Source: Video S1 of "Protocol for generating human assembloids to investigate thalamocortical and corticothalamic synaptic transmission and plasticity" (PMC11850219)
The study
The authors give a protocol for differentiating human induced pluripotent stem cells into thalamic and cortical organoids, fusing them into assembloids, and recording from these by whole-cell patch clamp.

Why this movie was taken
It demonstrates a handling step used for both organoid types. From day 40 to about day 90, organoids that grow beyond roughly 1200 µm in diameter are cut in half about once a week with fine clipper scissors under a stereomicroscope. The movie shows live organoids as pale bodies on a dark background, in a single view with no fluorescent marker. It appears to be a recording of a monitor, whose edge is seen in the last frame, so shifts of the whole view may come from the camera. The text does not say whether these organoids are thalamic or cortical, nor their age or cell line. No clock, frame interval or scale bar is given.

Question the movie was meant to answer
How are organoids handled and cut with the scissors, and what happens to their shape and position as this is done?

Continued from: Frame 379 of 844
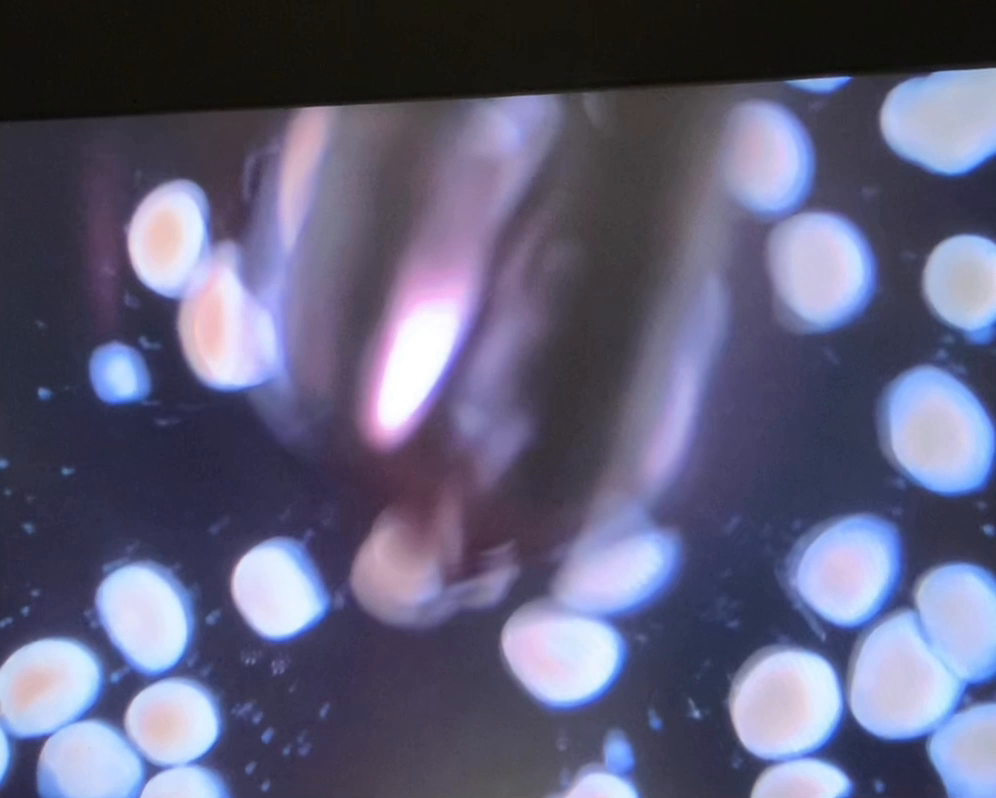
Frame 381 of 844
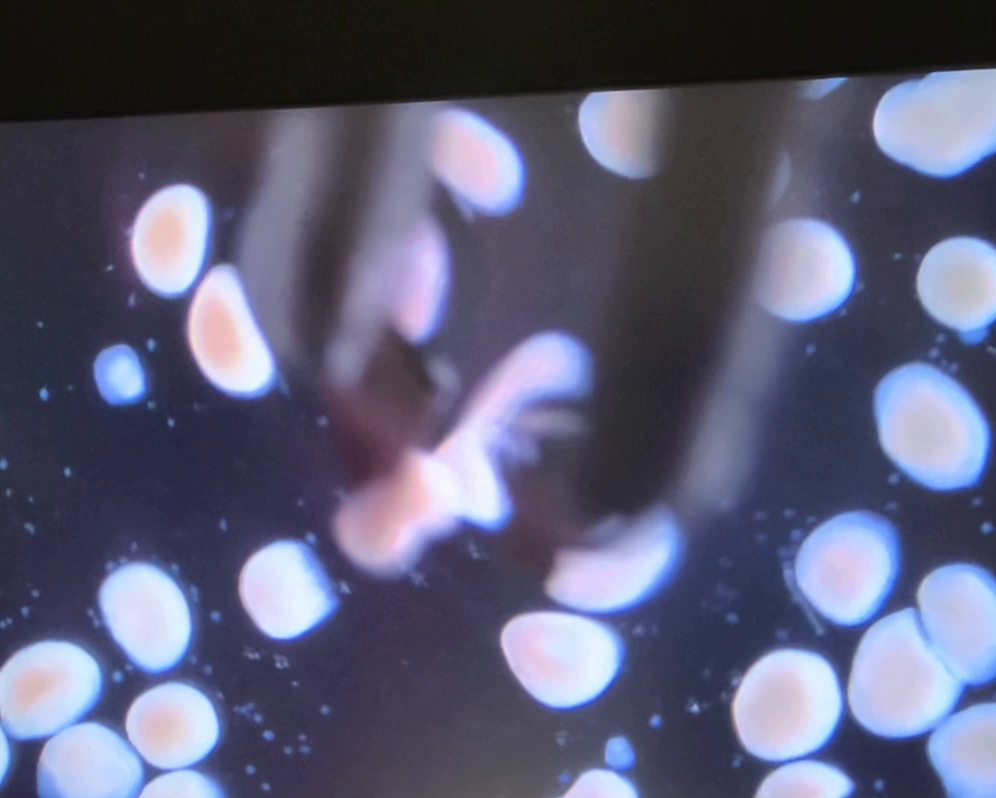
The blades have sprung open on the bitten organoid, and a single long outline now runs between them: a tinted, rounded lobe at the left tip, a bright, ragged middle and a pale arm reaching toward the other blade. This is probably two bodies overlapping rather than one organoid drawn out. The lobe has the tint of the bitten organoid, while the pale arm lies where the notched half above it was resting before the blades hid it, and a disturbed liquid surface can stretch such an outline. Real stretching cannot be excluded, because soft, cohesive neural tissue can extend while adhesion and matrix still carry load, and the frayed middle may include torn tissue. Neither true length nor separation is established.

Two smooth shapes reappear beside the left blade, but both lie too far off to be the notched half; at least one is an uncut organoid that the metal had covered. The piece under the right blade is the other half of the smaller central organoid, so its flat edge is no sign of a new cut. Organoids away from the scissors keep their shapes, and no cell cloud is obvious.

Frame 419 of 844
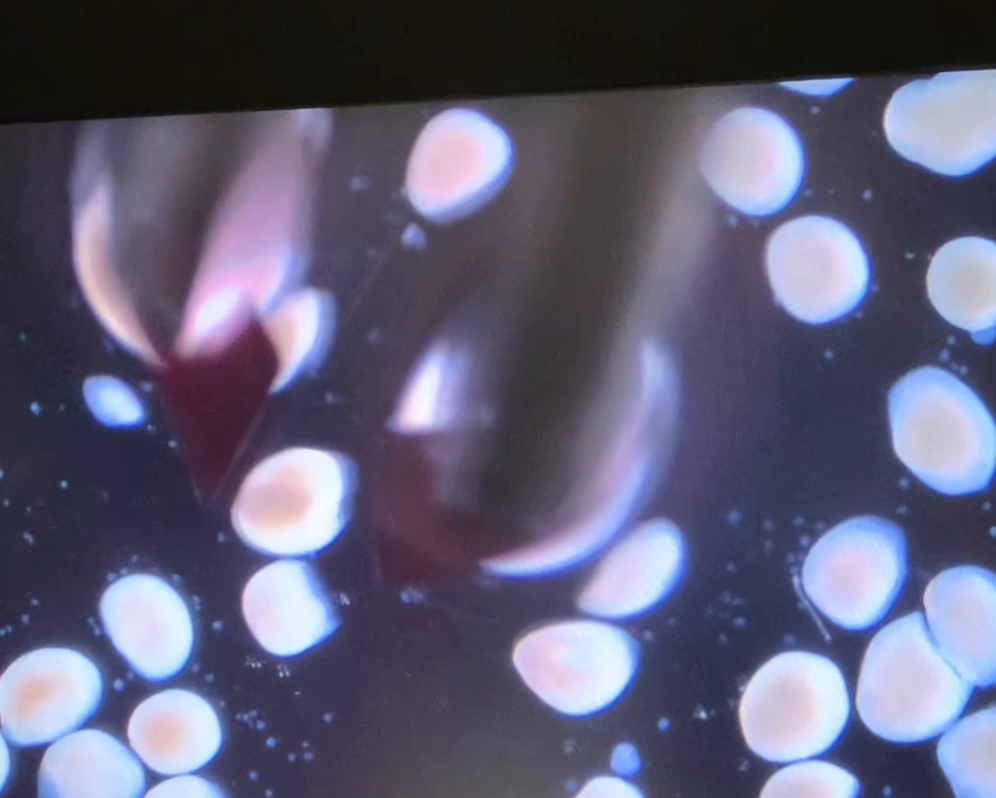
The bitten organoid is still one mass, so the last bite was probably incomplete. As the scissors open, the drawn-out outline resolves into its tinted tissue at the left tip and a separate pale, rounded-triangular body in the middle, with a clear gap and no strand between them. The pale body lies where the half of the smaller central organoid rested before the blades closed, so it is that half coming back into view, not a new piece. This also means the long arm was mostly optical distortion and overlap, not stretched tissue.

The tinted organoid looks two-lobed as it comes free, then appears as a single oval against the flat-faced half. Its lobes may be joined by an uncut bridge, or be cut parts still lying together. It rests on the flat-faced half rather than being fused to it; that half keeps its corners, and no cell cloud is obvious.

As the blades return, the pale body seems to bend into an arc and then a sliver. The tissue was whole moments earlier, and organoids near the left blade also smear into bands, so refraction, reflection and blade cover are likelier than a new cut.

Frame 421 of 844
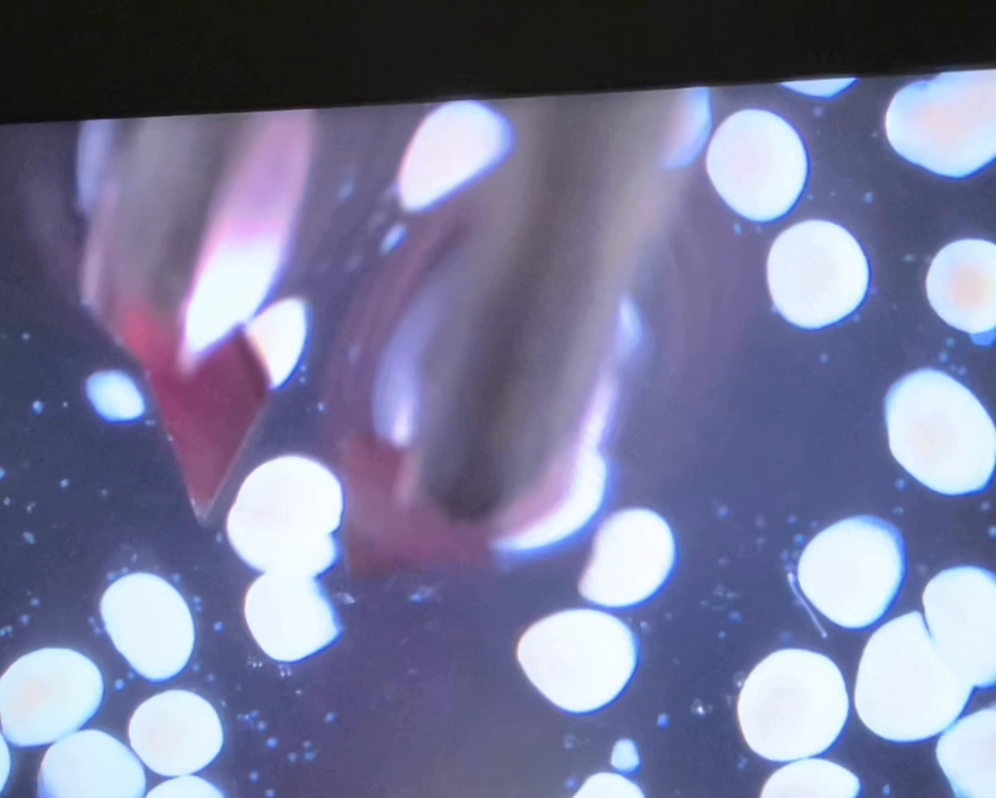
No new cut is evident, but the tinted piece at the left blade tip again looks two-lobed, with a sharp notch facing the other blade. It stays in place against the flat-faced half, so my earlier "single oval" may have been the misleading view. The notch could be a cleft from an incomplete bite, with a tissue bridge still holding the lobes. It could also be a kink from the bent liquid surface, and only a view with the blades withdrawn would tell. The border with the flat-faced half now nearly vanishes because the whole picture brightened, not because the tissues fused; tinted centres across the dish washed out at the same moment.

The pale body along the right blade thickens from a sliver into a stepped crescent. Tissue would hardly regain bulk this way, and an untouched neighbour by that blade also rounds out while the upper organoid becomes pointed, so shifting refraction and blade cover probably explain all three. No cell cloud is obvious.

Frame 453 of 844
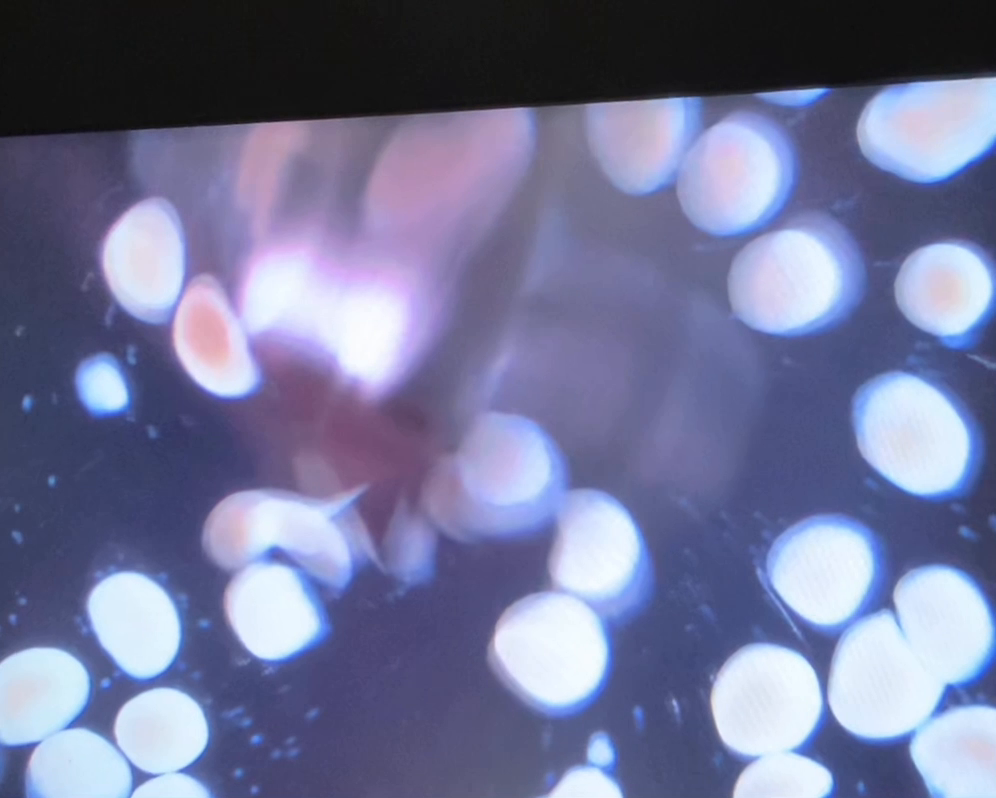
The two-lobed piece resting on the flat-faced half is probably being bitten again, this time with the blades closing across it. The left tip first slides over the piece, hiding part of it and leaving a stepped outline. The blades then snap shut, and the tissue appears as an arch: a tinted lobe on one side, a fainter one on the other and a pale band between. The band could be a bridge still held by cell adhesion and matrix, or one lobe blended from two moments, since untouched organoids also show doubled edges. Separation is therefore unproven, and the sharp spikes are more likely blade tips than tissue.

The pale body by the right blade becomes rounded again, confirming that its sliver and crescent shapes were optical or due to blade cover. Two smooth ovals likewise reappear beside the closed scissors. The flat-faced half stays beneath the bitten piece with a clear border, so there is no sign of fusion.

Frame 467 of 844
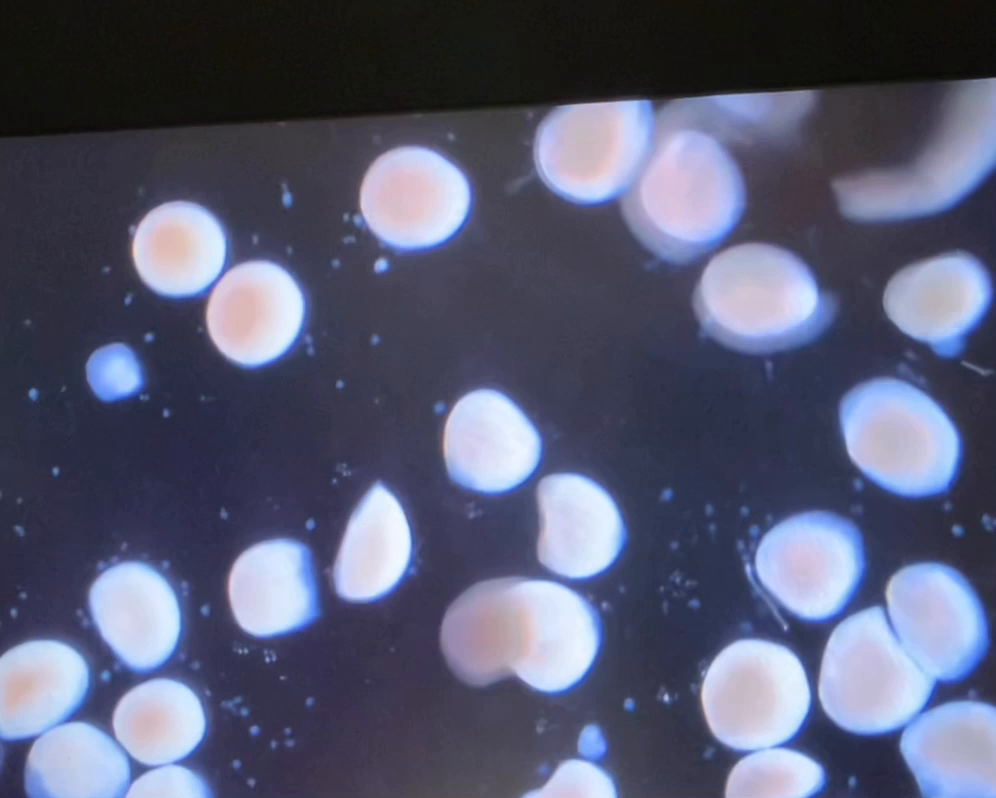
The two-lobed organoid has now been divided, so the pale band in the last note was at most a brief bridge or blended motion. As the closed scissors lift away, a wedge with a nearly straight side and sharp point stays beside the flat-faced half, while a tinted body, probably its partner, is drawn along at a blade tip and left against the rounded, travelling half of the first organoid. With the scissors withdrawn, no strand joins them. The wedge then turns slightly and a gap opens beside the flat-faced half, so that contact was not fusion. The tinted body's blurred overlap suggests it is moving or lying partly above its neighbour.

The wedge's sharp corners and the indented side of an older half of the smaller central organoid persist in the clear view: adhesion and matrix hold these shapes, and rounding has not begun. No obvious cell cloud appears.

Three organoids beside the former blade position are whole and round, confirming optical distortion. The scissors now cover the far upper organoid, so its notch and arc don't prove cutting.

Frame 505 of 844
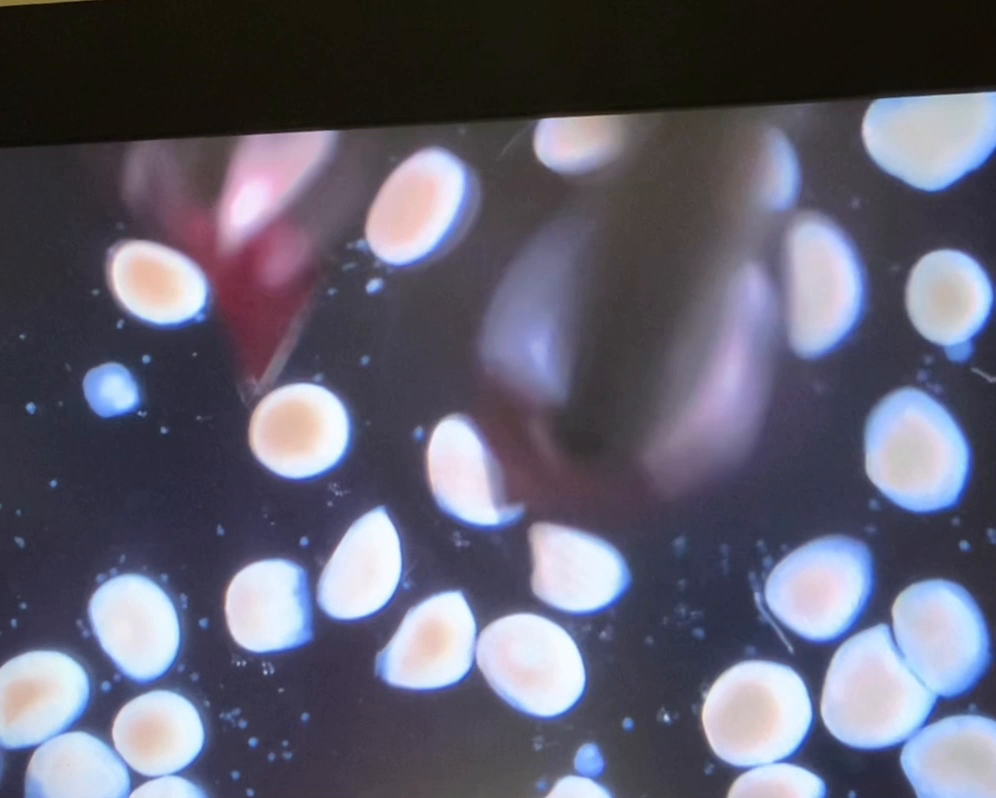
The left instrument tip, probably the other scissor blade, nudges the lower of two touching organoids toward the centre by slightly more than its own width. The organoid stays round and uncut, and its neighbour is left behind with no strand or scar between them. Their contact was therefore loose, as I suspected, without enough adhesion or cell migration across it to fuse them.

The tinted body slides off the rounded half of the first organoid and settles beside it as a compact wedge with a sharp corner. This explains the overlap and supports its being a cut half; adhesion and matrix still hold its angular shape.

The organoid below the right blade vanishes under metal. A D-shaped body then appears there, with a straight side facing the blade. It may be a fresh half, but cover or surface distortion could truncate a whole organoid, and the smooth crescents around the blade are probably refraction or reflection. The rounded-triangular piece's hooked edge likewise follows the blade. No cell cloud is obvious.

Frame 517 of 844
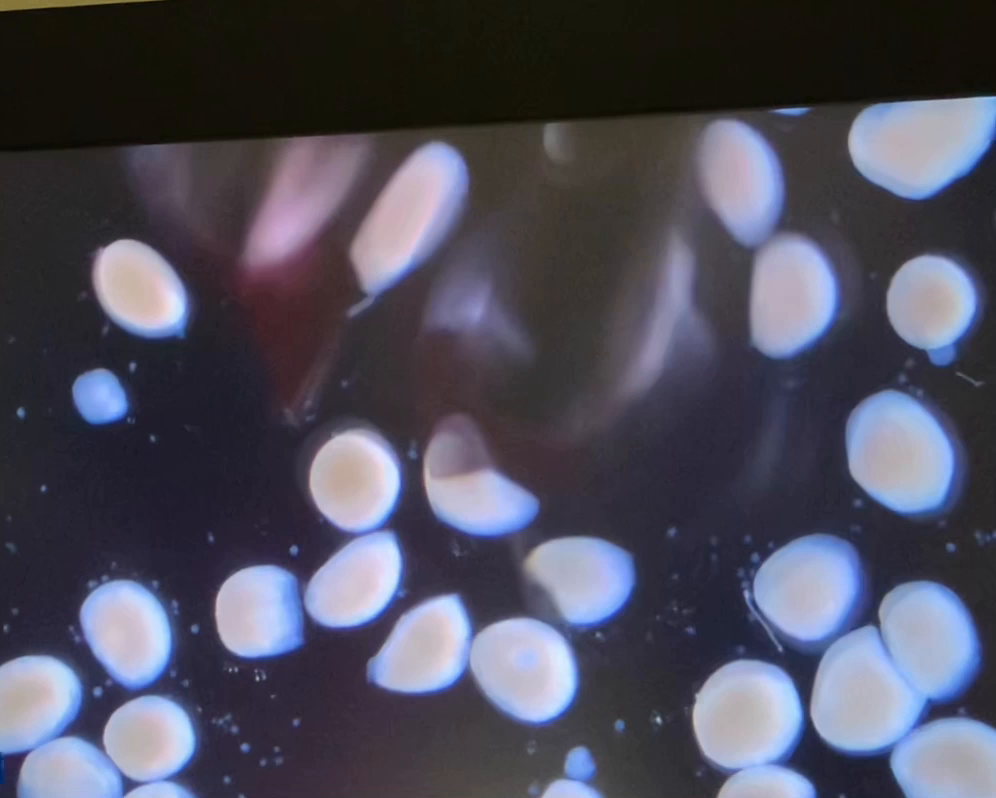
The pushed organoid is still whole and round as the left tip shifts it a further half-width or more, until it lies close to the wedge-shaped half. Its smooth outline suggests that it rolls or slides on the dish under a force too small to strain its cell adhesions and matrix.

No new cut is evident. The rounded-triangular piece becomes a complete, smooth oval once the right blade moves off it, so its hooked edge was blade cover; the dusky patch it carries afterwards is probably shadow or blade. The indented piece below turns L-shaped while the blade lies against it, then regains its bulk as the blade lifts, faster than tissue could regrow or rearrange.

The D-shaped body is hidden again, then returns with its straight side still facing the blade, beside a narrow neighbour, so whether it is a half remains open. The wedge's point looks blunter, probably from rolling or refraction, since rounding would take far longer.

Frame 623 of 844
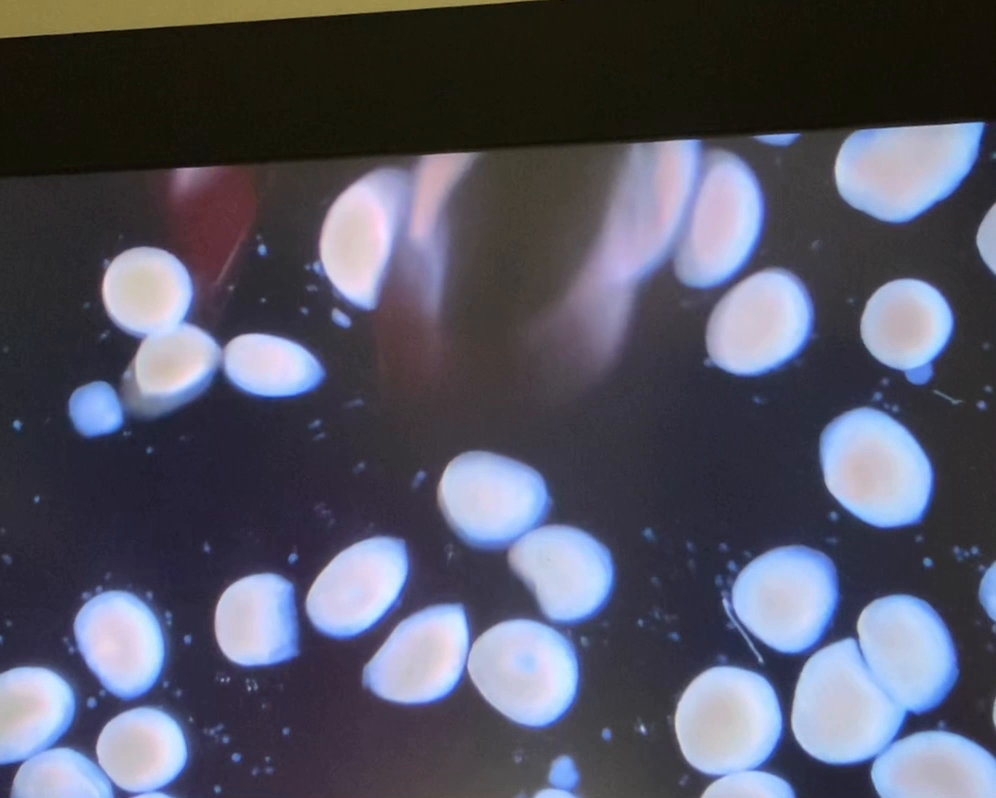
The pushed organoid has almost certainly been divided. The blades close across it, hiding all but one rounded side, and afterwards its place is empty, while two new bodies rest by the lone organoid at the far left. They appear to have travelled there with the withdrawing left tip, so cut tissue probably clung briefly to the metal before the stirred medium freed it. One is a compact oval with a pointed end; the other's doubled outline suggests it is still moving. Both hold together without an obvious cell cloud, so adhesion and matrix away from the cut survive.

The D-shaped body proves to be a whole, rounded organoid, so it was not a fresh half. The organoid by the returning blades was also whole and round while they were withdrawn, so its present truncation doesn't show a cut. The pale central piece loses its dusky patch, which was blade or shadow.

In clear view, the indented piece keeps its concave side and the older halves keep their corners, so rounding has still not visibly begun.

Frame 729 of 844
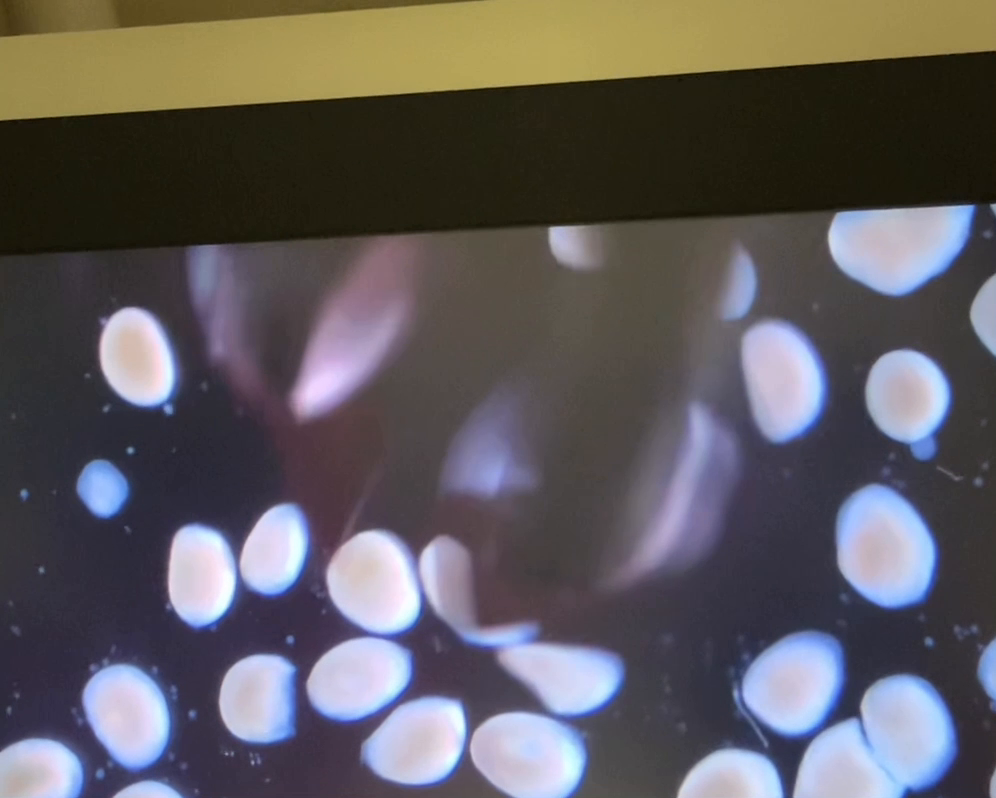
The two newest halves are swept away from the lone round organoid by the left tip, and the blades then close over the pointed one. It narrows to a sliver and a thin tail as the metal covers it, but when the scissors lift only two compact pieces are there, with no third fragment, so this was gripping or covering rather than another cut. The half with the doubled outline settles as a single body, confirming that it was moving. A gap opens between the pair, so their cut faces have not rejoined, and each stays compact after being dragged and pressed, showing that adhesion and matrix still hold it together. The pointed half looks rounder at the end, but rolling or refraction is likelier than cell rearrangement.

The organoid whose truncation I doubted proves whole and round. It is then pushed a little over two widths to the halves, probably in preparation for cutting, and slides freely with no obvious deformation or cut.

The pale central piece turns into a hook and its indented neighbour into a pointed wedge beside the open blades. Both were intact shortly before, so cover and refraction probably explain this; the lone organoid also turns oval untouched.

